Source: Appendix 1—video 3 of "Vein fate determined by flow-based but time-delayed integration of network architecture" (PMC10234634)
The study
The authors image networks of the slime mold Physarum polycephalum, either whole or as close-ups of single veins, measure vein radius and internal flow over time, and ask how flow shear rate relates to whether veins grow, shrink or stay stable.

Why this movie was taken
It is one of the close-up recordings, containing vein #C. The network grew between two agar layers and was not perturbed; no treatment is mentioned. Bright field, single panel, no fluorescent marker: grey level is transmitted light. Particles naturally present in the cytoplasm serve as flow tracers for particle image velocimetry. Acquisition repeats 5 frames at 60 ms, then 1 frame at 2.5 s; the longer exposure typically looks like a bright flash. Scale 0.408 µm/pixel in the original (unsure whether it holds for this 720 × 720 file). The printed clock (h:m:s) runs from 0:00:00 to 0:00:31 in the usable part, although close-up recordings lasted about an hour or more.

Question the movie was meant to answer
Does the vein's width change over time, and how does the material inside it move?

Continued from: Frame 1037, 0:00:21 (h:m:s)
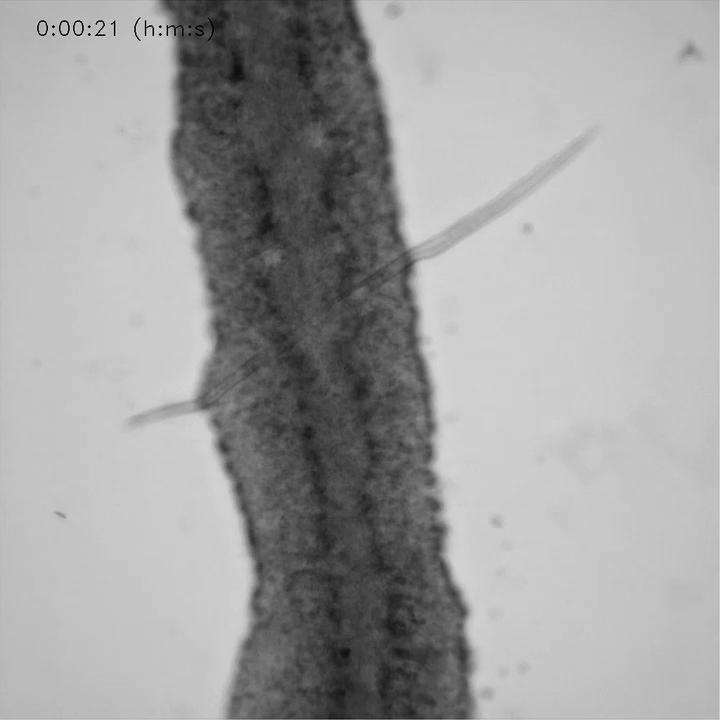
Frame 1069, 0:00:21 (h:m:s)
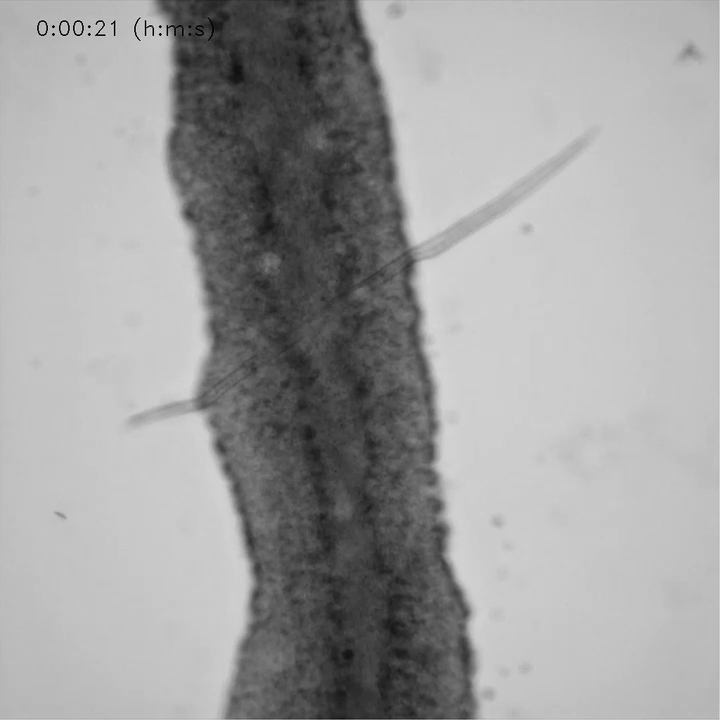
The vein keeps widening, and both flanks now share in it. Each outer edge moves out by roughly 1-2 µm if the scale holds, most clearly on the far side of the fibre from the broad end, while the fibre stays put. Relaxing actomyosin plus incoming cytoplasm still fits. The dark bands scarcely move, so the added width again lies in the ectoplasm. The core looks somewhat darker, as a thicker cytoplasmic layer would; that argues mildly against simple flattening, although focus may also have changed.

The pale body at the channel margin short of the fibre creeps about 2 µm toward it, so its gel is probably deforming slightly. A new pale body, probably a vacuole, appears mid-channel near the waist. It may be riding the endoplasm, but a single sighting cannot give flow direction.

Two whiteouts, probably 2.5 s exposures, share one printed second, further evidence that the clock understates elapsed time and that this widening is slower than it suggests.

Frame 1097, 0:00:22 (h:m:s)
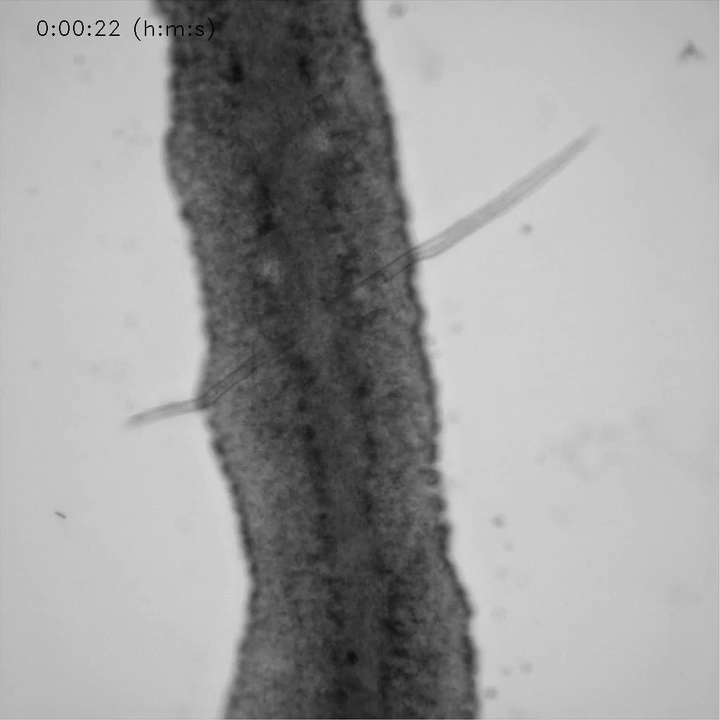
Endoplasm now streams toward the fibre crossing and on toward the waist, so shuttle flow has reversed again since the large vacuole was last seen moving the other way. Several probable vacuoles appear mid-channel as a loose train, and three can be followed together over about 8-12 µm toward the fibre if the scale holds. By the end they are no longer visible, either carried onward or lost to focus. They make this move within one burst of 60 ms frames, so the stream runs at roughly 60 µm per second, about ten times faster than the vacuoles carried earlier. The turnaround itself was not seen.

The pale body at the channel margin creeps only about 2-3 µm the same way. This contrast supports fluid endoplasm sliding past gelled cytoplasm, which the stream may be dragging slightly.

The vein still widens, by about 1-1.5 µm on either flank. The dark bands hold position, so the ectoplasm again appears to take the added width. Relaxing actomyosin with cytoplasm entering under network pressure still fits, although the movie does not show whether inflow exceeds outflow here.

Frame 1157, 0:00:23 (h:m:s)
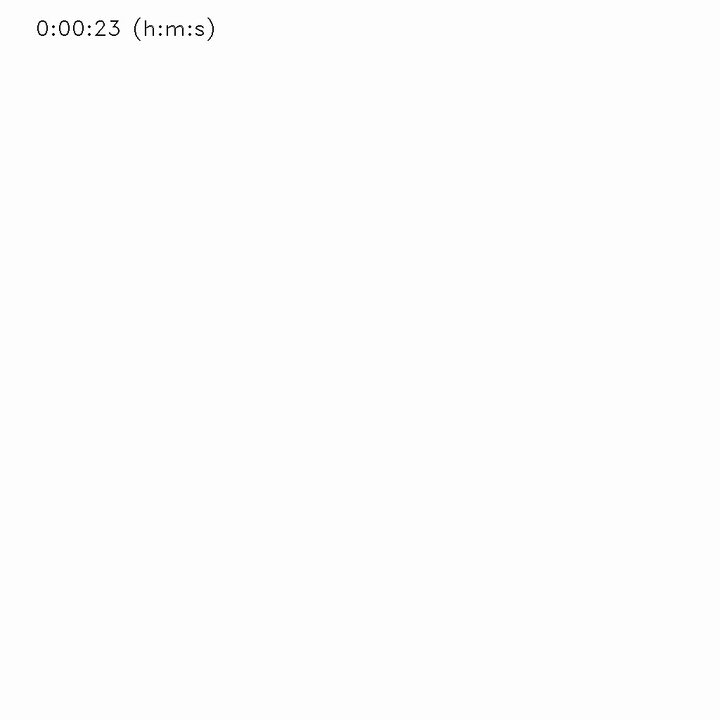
Endoplasm keeps streaming toward the fibre crossing and the waist, now dislodging material from the channel margin. A pale, probably vacuolar body beside a dark band holds still at first, then slips about 7 µm inward and toward the fibre if the scale holds, and is gone soon after. A similar body then appears mid-channel near the waist, about 140 µm downstream, and moves about 12 µm farther within one burst, roughly 65 µm per second. It may be the dislodged one swept along, since such a stream covers that distance in a few seconds, but a missing stretch prevents tracing it. A dense granule beyond the waist also disappears, probably carried off.

The margin body on the opposite side of the channel creeps about 6-9 µm the same way, while the small one beside the fibre stays put. The gelled ectoplasm thus seems to yield unevenly, perhaps as shear drags or softens its inner layer; focus loss remains possible.

The vein keeps widening during this fast flow: both flanks move out by 1-2 µm, adding 3-4 µm of width except at the broad end, where the gain is nearer 1.5 µm. Fast inflow and swelling thus go together here, as they would if cytoplasm were being pushed in while the wall relaxes. The final whiteout is the long exposure.

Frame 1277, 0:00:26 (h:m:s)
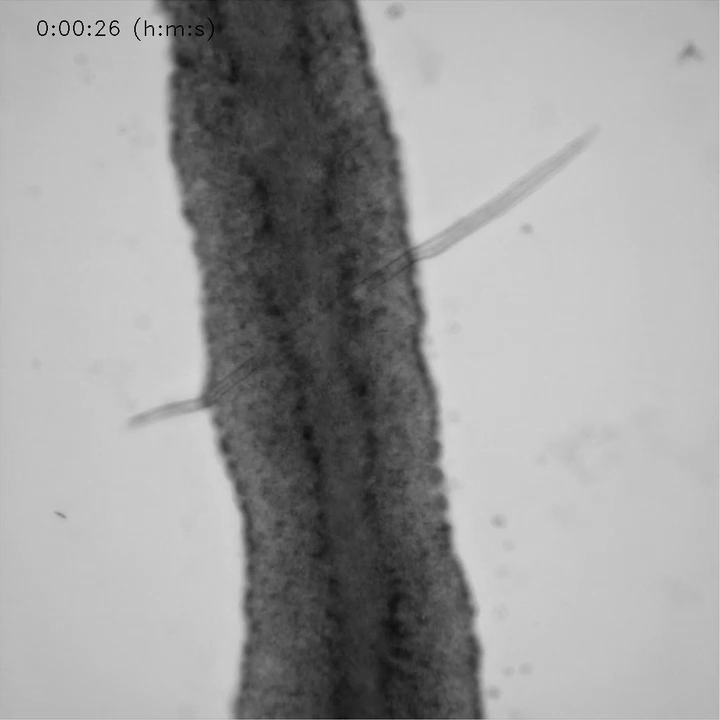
The vein passes its widest point at about 0:00:23.5 and is contracting again. Near the margin bodies both flanks draw in by 2-3 µm, about 5 µm of width if the scale holds; at the fibre the loss is about 3 µm, and at the waist and broad end nearer 1-2 µm. Renewed actomyosin tension is the likely cause, though falling pressure elsewhere would also let the wall recoil.

Streaming reverses soon after. At first the core grain still shifts slightly toward the fibre; at about 0:00:24.7 it is almost still within a burst; then it starts to shift the opposite way, away from the waist and back across the fibre. As at the earlier peak, the flow turns about one printed second, perhaps ten real seconds, after the vein is widest.

The margin body that had been creeping toward the fibre advances a few micrometres more and then slips back by 2-3 µm, probably dragged by the reversed stream or recoiling elastically with its gel. The dark bands barely move. The small body beside the fibre stays anchored, so the ectoplasm there still holds.

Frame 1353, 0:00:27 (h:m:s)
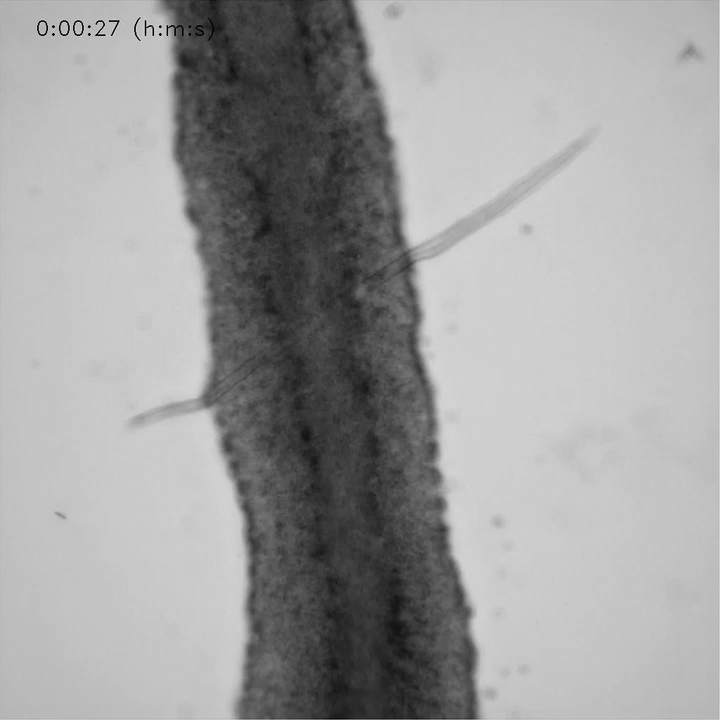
The vein keeps contracting. Both flanks draw in by about 1-2 µm if the scale holds, from the broad end past the fibre to beyond the waist, 3-3.5 µm of width in all, while the fibre's free ends stay put. Actomyosin shortening in the ectoplasm is the likely cause, although wall recoil as pressure falls elsewhere in the network remains possible.

The dark bands beside the channel do not close in with the outline; they separate slightly, by 1-2 µm. The loss of width therefore falls in the ectoplasm. This wall layer probably gives up fluid cytoplasm when the vein contracts, much as it seemed to take it up during widening.

Streaming is now reversed with this contraction. The core grain, where it can be matched within a burst, shifts by several micrometres from the broad end toward the fibre and onward, up to roughly 50 µm per second, while the wall grain stays still. A few dense granules appear mid-channel near the waist and are soon gone, probably carried by this flow. The small pale body beside the fibre remains essentially anchored.

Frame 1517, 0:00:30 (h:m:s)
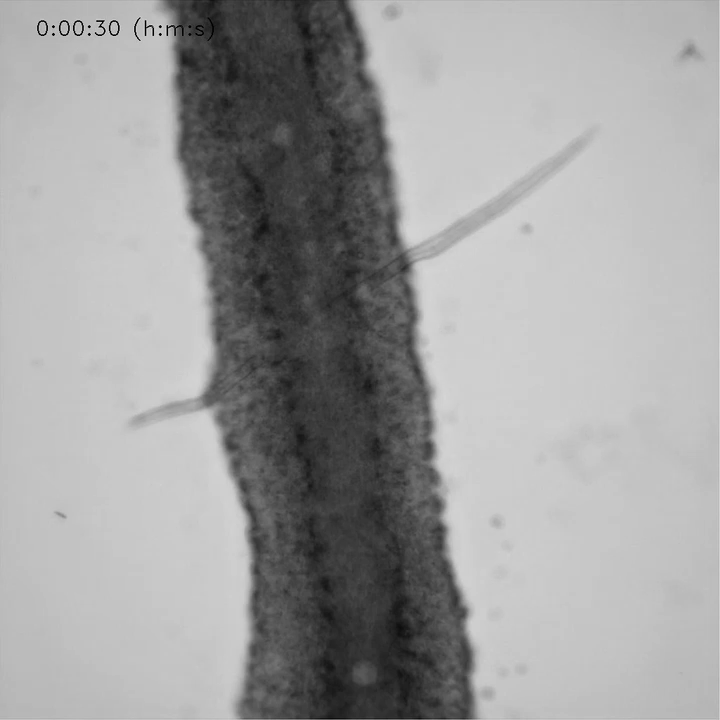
Endoplasm carries a probable vacuole from the waist right across the fibre crossing, slows to a stop, and then turns back, all while the vein contracts. A pale body appears mid-channel near the waist, and in successive bursts what is probably the same body lies about 93, 56, 29 and 8 µm farther on if the scale holds, roughly 185 µm in all. With bursts about 3 s apart it slows from about 30 µm per second to rest. A second body follows from the broad end, covers its last 15 µm toward the fibre and stops near the waist, then returns about 16 and 22 µm toward the broad end. The first body, now beyond the fibre, hardly moves again, perhaps because it has come to rest in slower cytoplasm near the margin. Shuttle flow explains this better than drift, since the small body beside the fibre stays anchored.

Both flanks still draw in, by 1-1.5 µm, so a turn in flow need not accompany a turn in local width; pressure elsewhere in the network probably drives it.

The dark bands now separate by about 5 µm around the waist, so the channel seems to widen while the ectoplasm thins. Contracting ectoplasm may be squeezing fluid into the channel, its inner layer may be softening, or the tube may be rounding up.

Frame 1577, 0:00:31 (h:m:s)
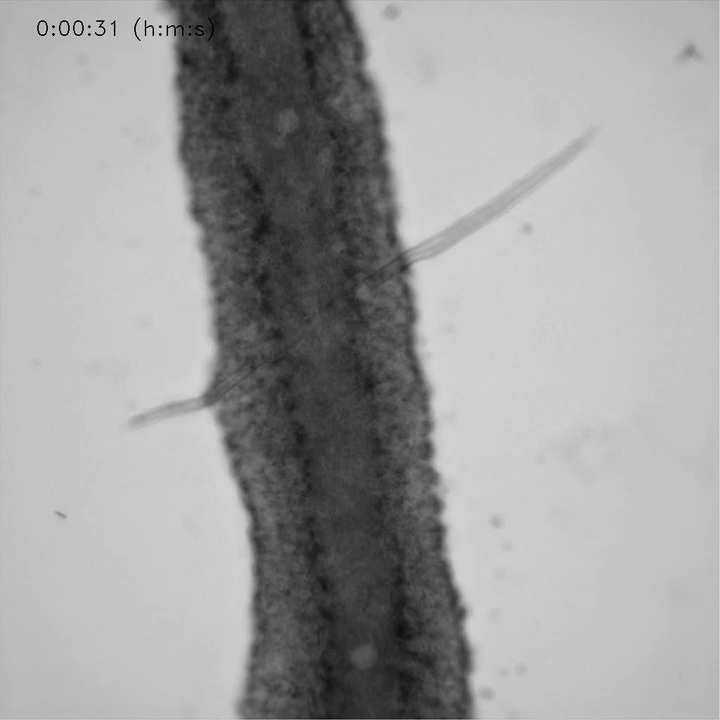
The endoplasm shuttles again near the broad end. The pale, probably vacuolar body there first runs about 13 µm farther from the fibre crossing if the scale holds, slowing as it goes, then turns back and covers about 4-5 µm and finally 15 µm toward the fibre. Slowing before the turn fits a falling and then reversing pressure difference, though identity across the whiteout is not certain. The fine grain of the core agrees: by the end it shifts toward the fibre within a burst, about 1 µm at a time.

The body on the other side of the fibre creeps only about 4 µm, away from the fibre, most of it after the turn. It probably lies in slower cytoplasm near the margin, so the core does not move as one plug.

The contraction continues at the same slow pace as before, taking about 1 µm off the width, while the dark bands keep separating slightly and the small body beside the fibre stays anchored. Flow thus turned with no turn in local width, again pointing to pressure set elsewhere in the network.

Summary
This *Physarum* vein is a tube of one giant multinucleate cell: gelled ectoplasm surrounds a channel of fluid endoplasm. Other work attributes its rhythmic pumping to actomyosin in the ectoplasm, with actin filaments that encircle the tube (PMC13635908). Here the vein narrowed (0:00:00-0:00:05.5), widened (to 0:00:10), narrowed (to 0:00:18-0:00:19), widened (to 0:00:23.5) and narrowed again (to 0:00:31). Each cycle takes about 13.4 printed seconds. The 2.5 s exposures recur about 3.3 times per printed second, so the clock counts playback; if the stated timing holds, a cycle lasts about two minutes, near other reports. Widening takes about half as long as narrowing.

Endoplasm moved toward the fibre crossing and broad end until about 0:00:11, slowly and nearly stalling around 0:00:06; back the other way at 0:00:12-0:00:18; toward the broad end again by 0:00:22 and until 0:00:24.5, at about 60 µm per second at 0:00:22-0:00:23; and back at 0:00:25-0:00:29. It turned twice more near the broad end at 0:00:29-0:00:31. Bodies at the channel margin crept or stayed put, as expected where fluid shears past gel. The vein stayed intact.

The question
The movie answers much of it. Width clearly changes, and reversibly: near the large vacuole's starting position the vein averages about 90 µm at 0:00:00, 86 at 0:00:05, 99 at 0:00:10, 86 at 0:00:18, 98 at 0:00:23 and 86 at 0:00:31, if the scale holds, while the background stays fixed. Over these two cycles growth or shrinkage cannot be judged. The later part of the same file, to 1:25, shows successive peaks and troughs falling by about 5-10 percent, so the vein does seem to shrink slowly.

Endoplasm clearly shuttles, from about 5 µm per second (0:00:12-0:00:13) to about 60 (0:00:22-0:00:23). Both times the vein was widest, flow turned away from the broad end about one printed second, roughly ten real seconds, later. Yet at 0:00:29-0:00:31 it turned twice while the vein simply kept narrowing, so pressure elsewhere in the network probably sets much of the flow. Shear rate remains unresolved: tracers are few, their depths are unknown, and fast flow outruns the gaps between bursts.

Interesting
1. The channel need not follow the outline. Near the waist, the dark bands lie about 21 µm apart at 0:00:22, when the vein is wide, but about 32 µm apart at 0:00:31, when it is narrow. The two are not simply opposite, since the spacing stays near 25 µm from 0:00:10 to 0:00:18 while the vein narrows. Ectoplasm may take up and release fluid, or the tube may flatten and round up. The spacing change is fairly certain, its cause is not. Optical sections of the vein, with a fluid-phase dye, would separate these. It matters because outer width may misstate channel radius, and hence shear.

2. The channel's gelled margin yields unevenly. During the fast flow at 0:00:22-0:00:23 one vacuole broke loose and another crept, slipping back a little after the flow reversed, while one beside the fibre held. Shear may soften or erode the inner ectoplasm. I am moderately unsure, since focus loss could mimic release. Tracking embedded beads while driving flow with controlled pressure would test it.

3. Flow turned with a similar delay after both width maxima. A pressure wave passing along the network could do this, with local squeezing only adding to it. Two cycles are few, and the delay rests on the acquisition timing. Velocimetry with true timestamps over many cycles, at several places along the vein, would test it.

